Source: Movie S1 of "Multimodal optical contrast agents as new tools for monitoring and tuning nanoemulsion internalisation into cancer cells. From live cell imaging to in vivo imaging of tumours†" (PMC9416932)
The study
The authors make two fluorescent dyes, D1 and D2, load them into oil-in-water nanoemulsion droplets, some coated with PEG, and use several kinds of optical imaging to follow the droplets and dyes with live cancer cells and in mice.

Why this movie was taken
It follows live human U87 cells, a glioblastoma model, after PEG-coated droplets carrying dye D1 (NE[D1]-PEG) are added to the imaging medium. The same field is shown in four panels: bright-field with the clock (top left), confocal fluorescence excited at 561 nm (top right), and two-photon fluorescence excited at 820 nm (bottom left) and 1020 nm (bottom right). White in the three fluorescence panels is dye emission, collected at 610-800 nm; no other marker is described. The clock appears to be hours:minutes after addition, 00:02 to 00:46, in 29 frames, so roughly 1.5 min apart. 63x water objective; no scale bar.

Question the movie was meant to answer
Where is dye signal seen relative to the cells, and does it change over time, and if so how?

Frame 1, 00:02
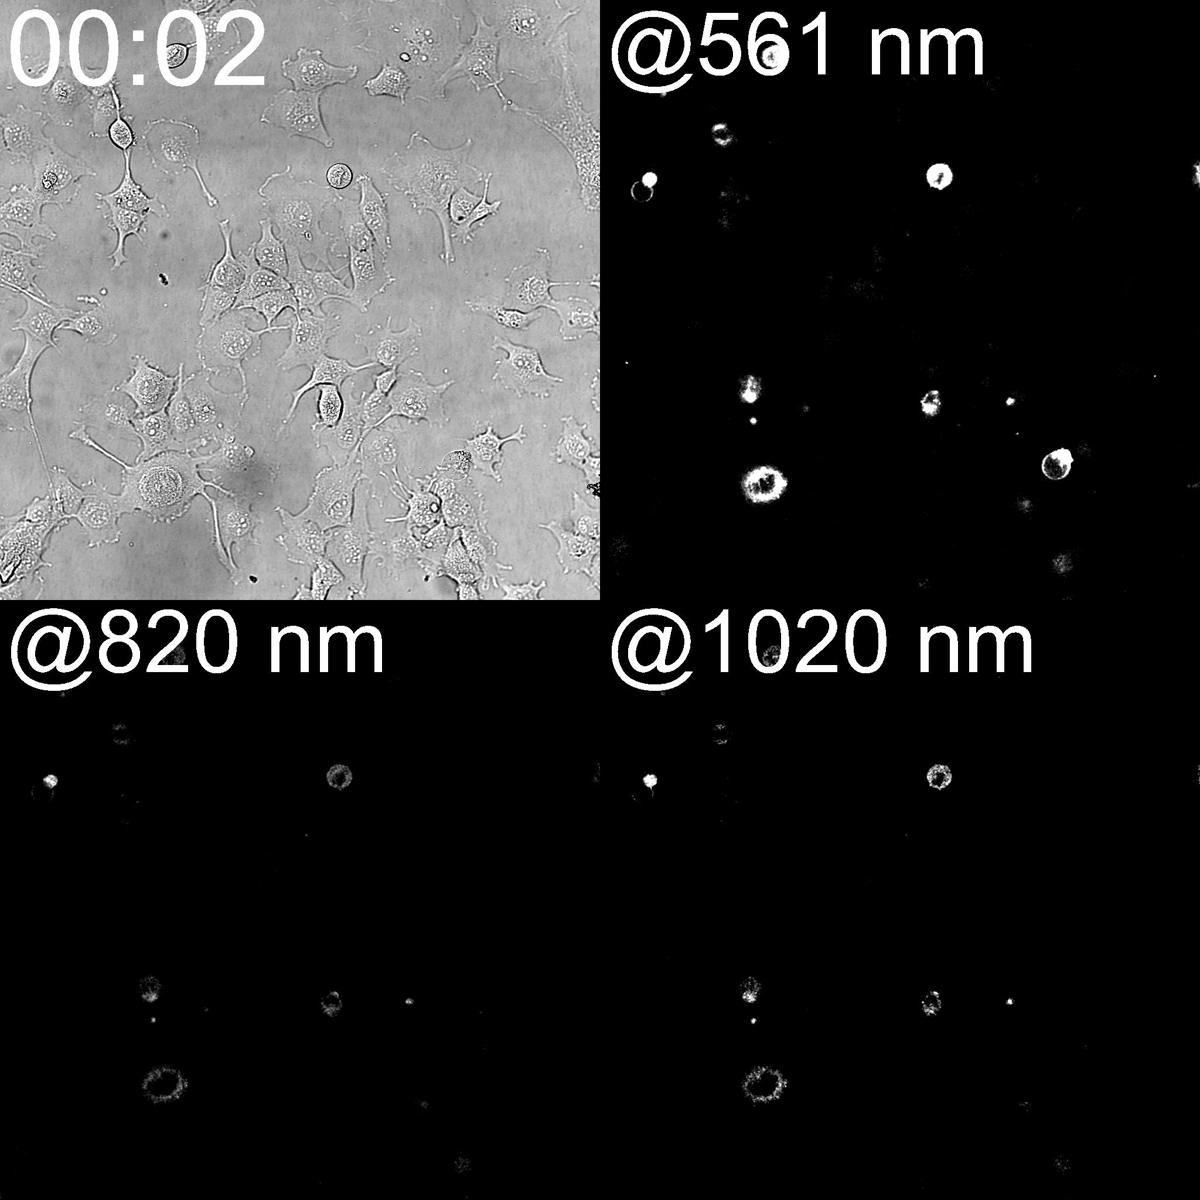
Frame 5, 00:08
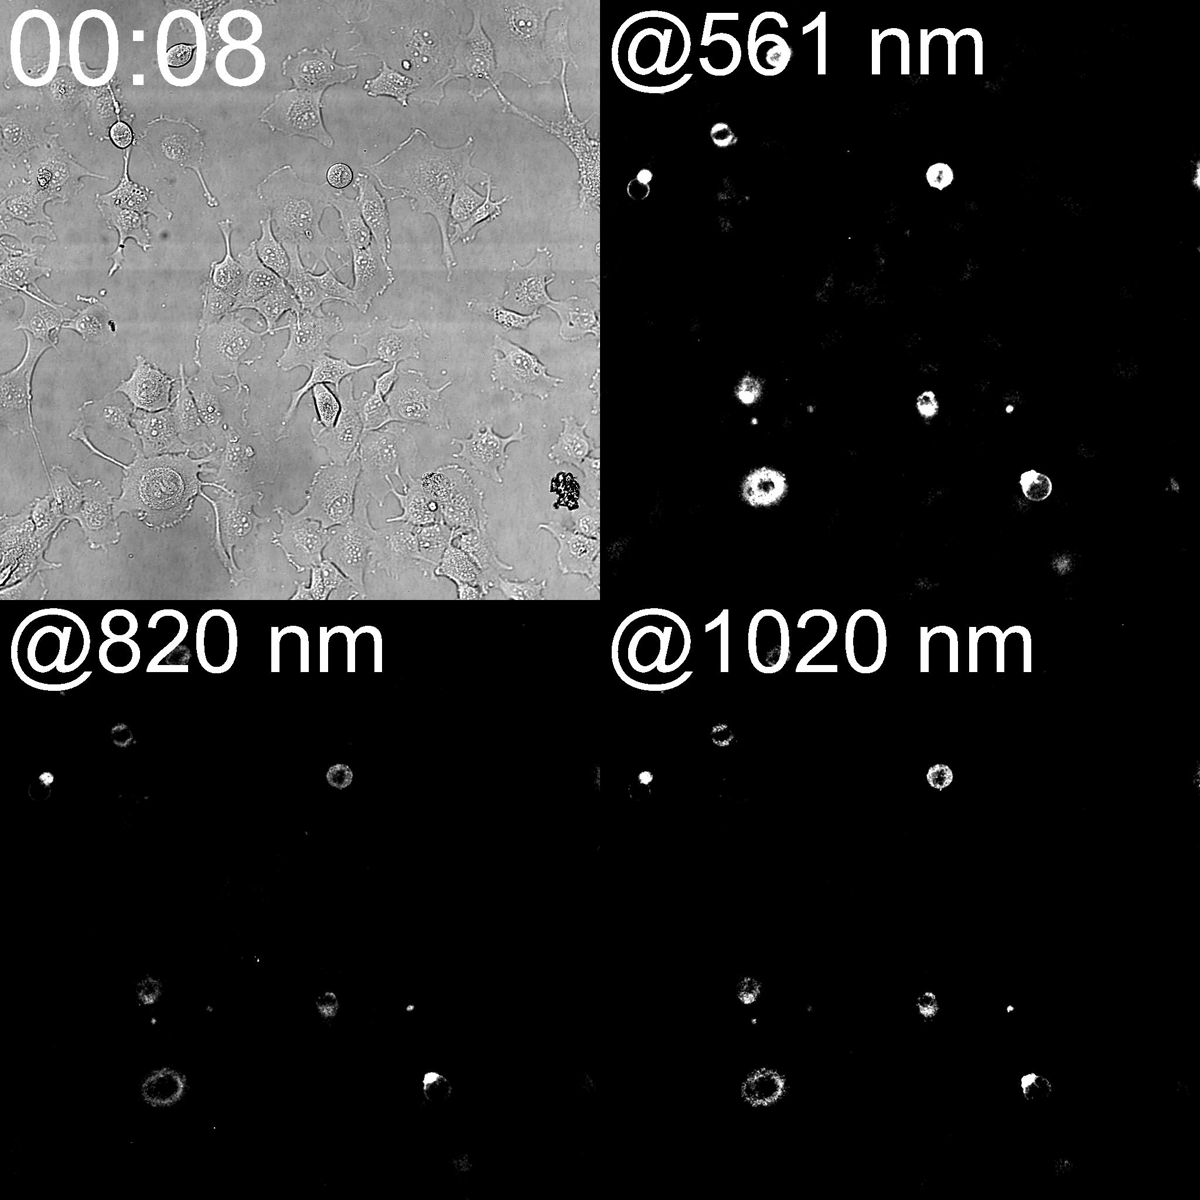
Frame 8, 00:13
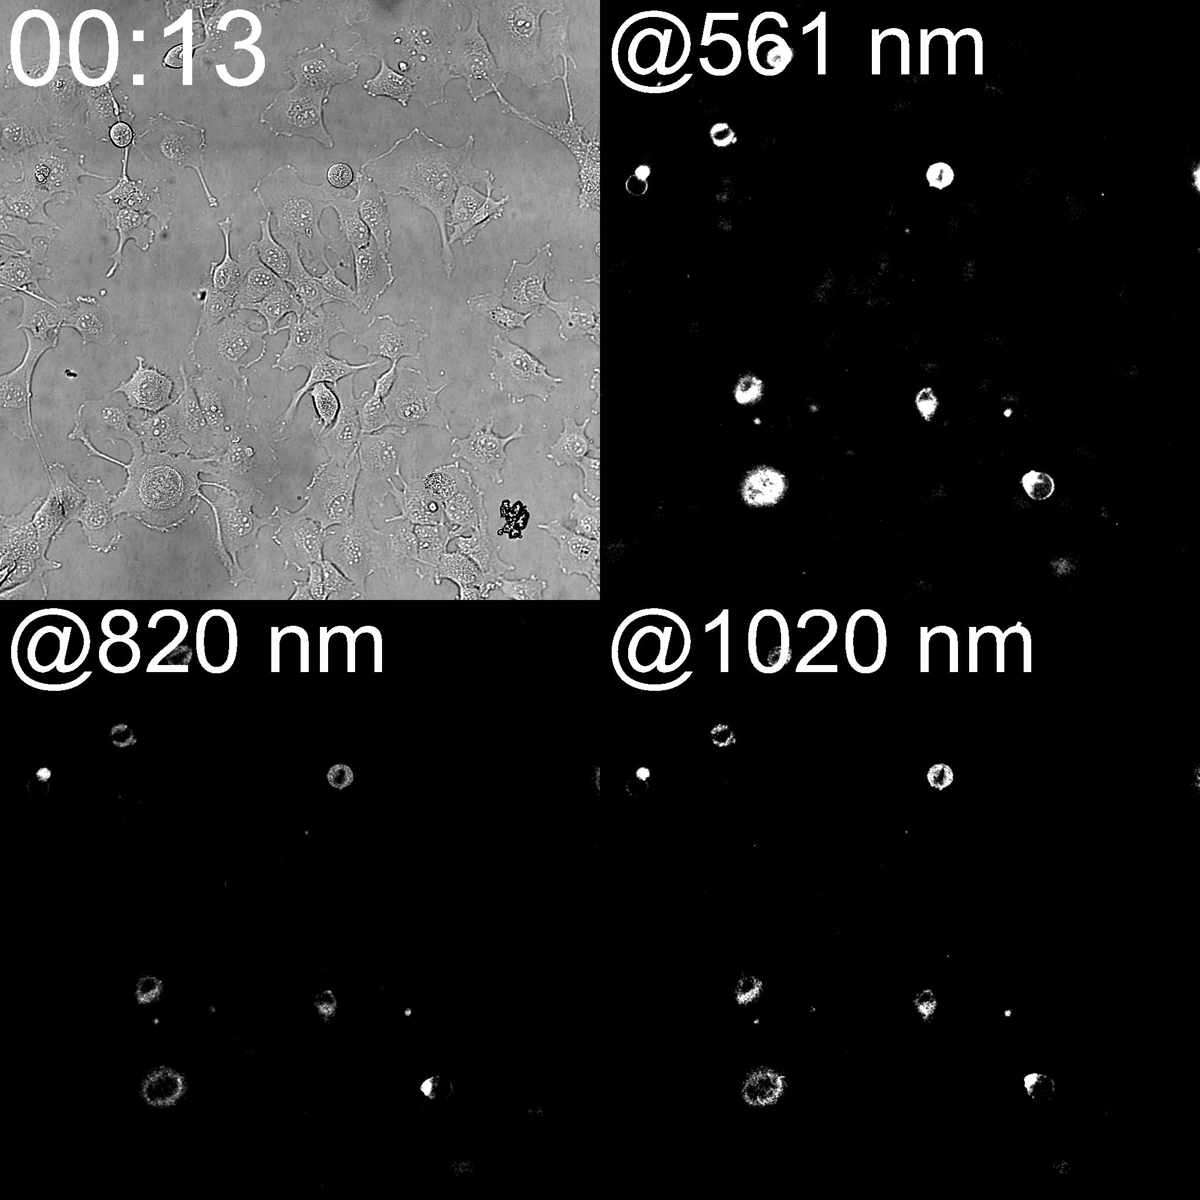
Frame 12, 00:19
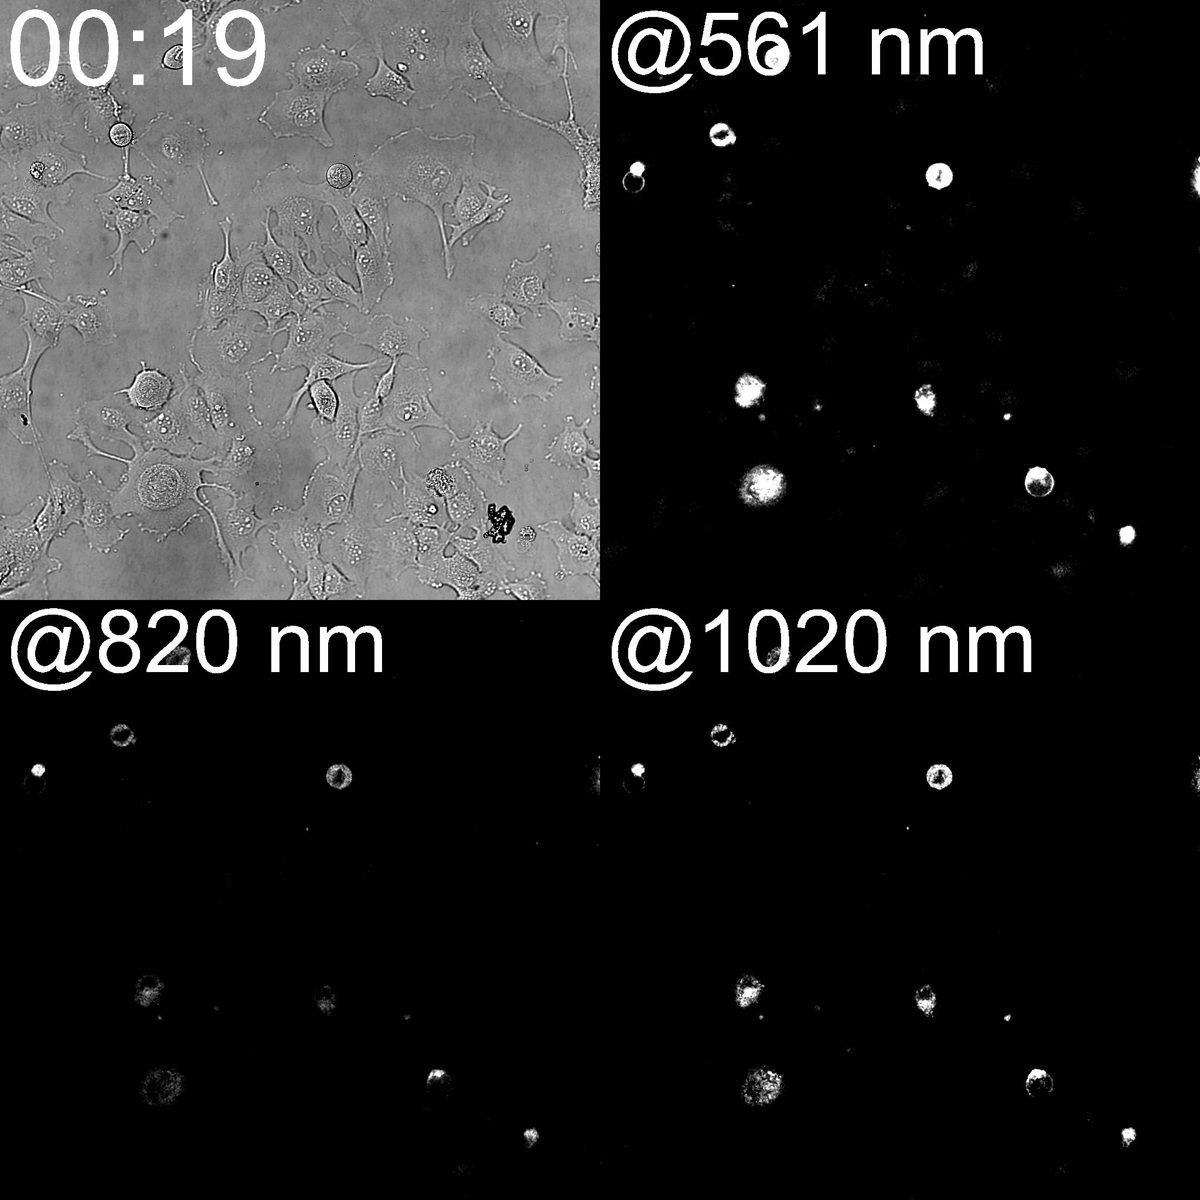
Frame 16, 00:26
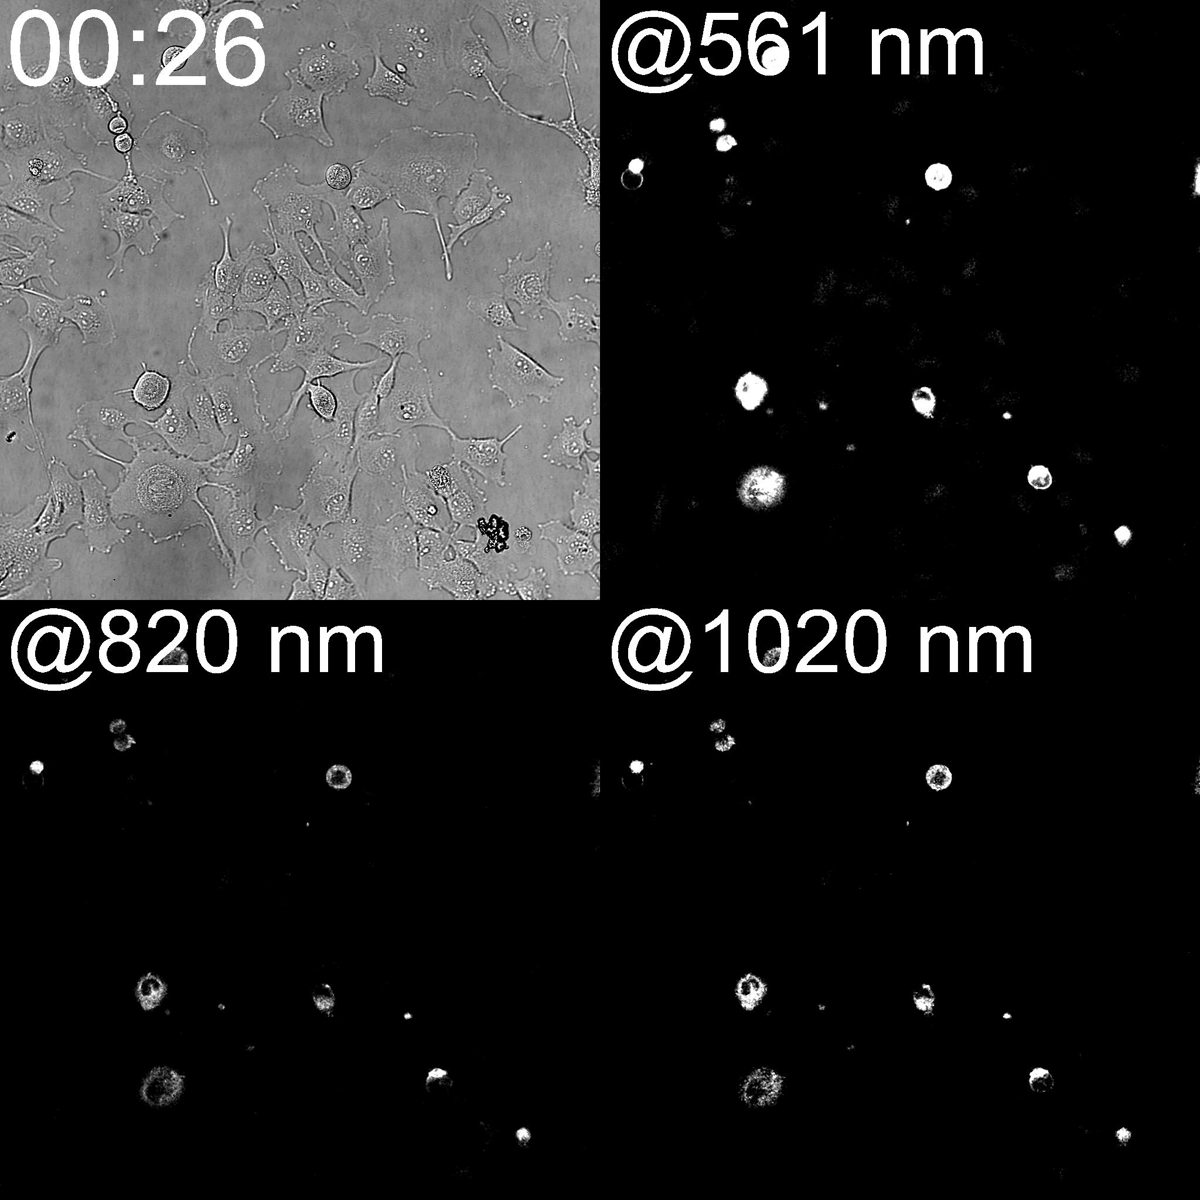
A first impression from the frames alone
Strong D1 signal seems to mark cells that are in, or about to enter, rounding and division. At 00:02 only a handful of attached cells emit strongly. Two are already mitotic or nearly so and divide by about 00:24 and 00:38. The compact cell above the very large cell is bright while still angular and spread, then rounds and divides at 00:43-00:46. The very large cell and the lemon-shaped cell are also bright before they round, from about 00:38. I saw no dark spread cell round up or divide. Cell height in the section explains brightness after rounding, but explains less well a bright cell that is still spread with a broad lamella about 35 minutes before it rounds. G2 cells may be taller, or may hold more membrane or lipid that takes up D1, or may take up dye faster. The alternative is that the section sits high and simply selects thick cells, which are often near mitosis. The number of cells is small.

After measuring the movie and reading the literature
Brightness probably marks tall cells, not coming division
The few glowing cells are probably those tall enough to reach a thin imaging plane above the flat cells: two still-spread bright cells glow only over their central bulge, and the daughters of one division fade as they flatten, so this movie does not show that dividing cells take up more dye.

The decisive test, dye per cell volume in z-stacks with a cell-cycle marker, cannot be run on these movies. What follows is evidence from single planes and few cells.

The observation is partly right. Six rounded or domed attached cells are bright at the start. Three split in view, one of them with so much blebbing that death or faulty division is possible; two round without dividing; one is half hidden by the clock. Other bright objects were not seen to divide.

The first reader argued that height explains poorly a cell that is bright while spread. But in 2 of 2 such cells only the bulge around the nucleus glows, about a third of the footprint; the thin skirt is black, 0.01-0.04 grey levels against 109-136. In one division, both daughters fade as they flatten: 1020 nm signal drops from 46-49 to 1-2 while the faint field rises threefold. In the companion movie, 3 of 3 dark cells picked by eye light up only as they round, so early brightness is no general forerunner of rounding. One flat dark cell in this movie also lights up as its centre condenses.

Some measurements go the other way. Daughters in the companion movie partly re-spread without fading, about four thick-looking cells in this movie start dim, and many flat cells brighten later without rounding. Incomplete flattening, insufficient height and continuing uptake could explain these, but none was tested.

I therefore put section height at about 0.85 as the main cause: seen are shape and signal changing together; inferred is that height links them. A modest extra dye load before division is not excluded, since bright pixels saturate and dark ones clip. It would not be a surprise: targeted particles enter G2/M-synchronised U87 cells more (PMC4897711), and in the nearest study the G2 excess disappears once cell area is considered (PMC6538724).

The passages I found in the paper do not discuss division, though Fig. 9 shows the dividing cell. Fig. S7 supports dye emission rather than autofluorescence. Fig. 8's five-cell uptake curves may mix uptake with shape change (inference). Finally, Figs 8 and 9 label this field D2, while its clock matches the described D1 movie; the companion movie has the reverse conflict. The dye here is uncertain and "D1" should be dropped from the claim. Nothing biologically new is left.

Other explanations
1. More dye per volume in G2/M (first reader): about 0.08 as a material contributor. For: bright cells are enriched for mitosis; folate-targeted particles enter G2/M-synchronised U87 cells more (PMC4897711); some thick-looking cells are dim. Against: tests 1-3; G1 and G2 uptake equal per area elsewhere (PMC6538724).
2. More total dye in G2 cells because they are larger: about 0.5 as an addition; not measurable in one plane.
3. Focus drift or bleaching explains the daughters' fade: about 0.03, since other cells brighten. Drift may contribute to flat cells brightening. The very large cell goes ring, disc, ring: section shift or nuclear changes, unresolved.
4. Dying cells take up more dye: about 0.1 as a contributor, for granular bodies, and possibly the blebbing sphere.
5. Dye lost at division: under 0.03. Signal stays high for several frames after division (113 to 95, frames 14-18), and daughters of a division in the other movie keep theirs.

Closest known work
NEAREST, opened: PMC6538724, over 10,000 cells: G2 cells contain more nanoparticle vesicles than G1, but equal numbers per cell area. Same question; quantum dots, whole-cell counts and size correction, no optical-plane issue.
PMC4897711 (opened): folate-targeted polymer uptake ranks G2/M > S > G0/G1 in A549 and U87 by flow cytometry after synchronisation and 2 h exposure. Same proposed direction; whole cells, other particles.
PMC9832065 (opened): states that large or G2/mitotic cells take up more particles, citing Kim et al. 2012 (not opened).
PMC5668354 (opened): height of mitotic cells; no dye uptake.
PMC9416932: source.
LEFT AS NEW: no established biology. Only a caution specific to this dataset: section height probably selects the bright cells, and dye labels conflict between figures and movie clocks.

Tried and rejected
Duplicates, dropouts, saturation, clipping. Bleaching or focus loss for the fading daughters: rejected, other cells rise. Brightness throughout spread cells: no, 2 of 2. Earlier box sums for the other movie included neighbours; replaced by tight boxes. Automated search for falling signals: 7 of 37 peaks here and 4 of 81 there; only the two daughters here are a clear flattening event, and the 4 there were not inspected individually. Whole-field fold rises not used, because of saturation and clipping. Seven literature searches returned no nanoemulsion cell-cycle report that I recognised.

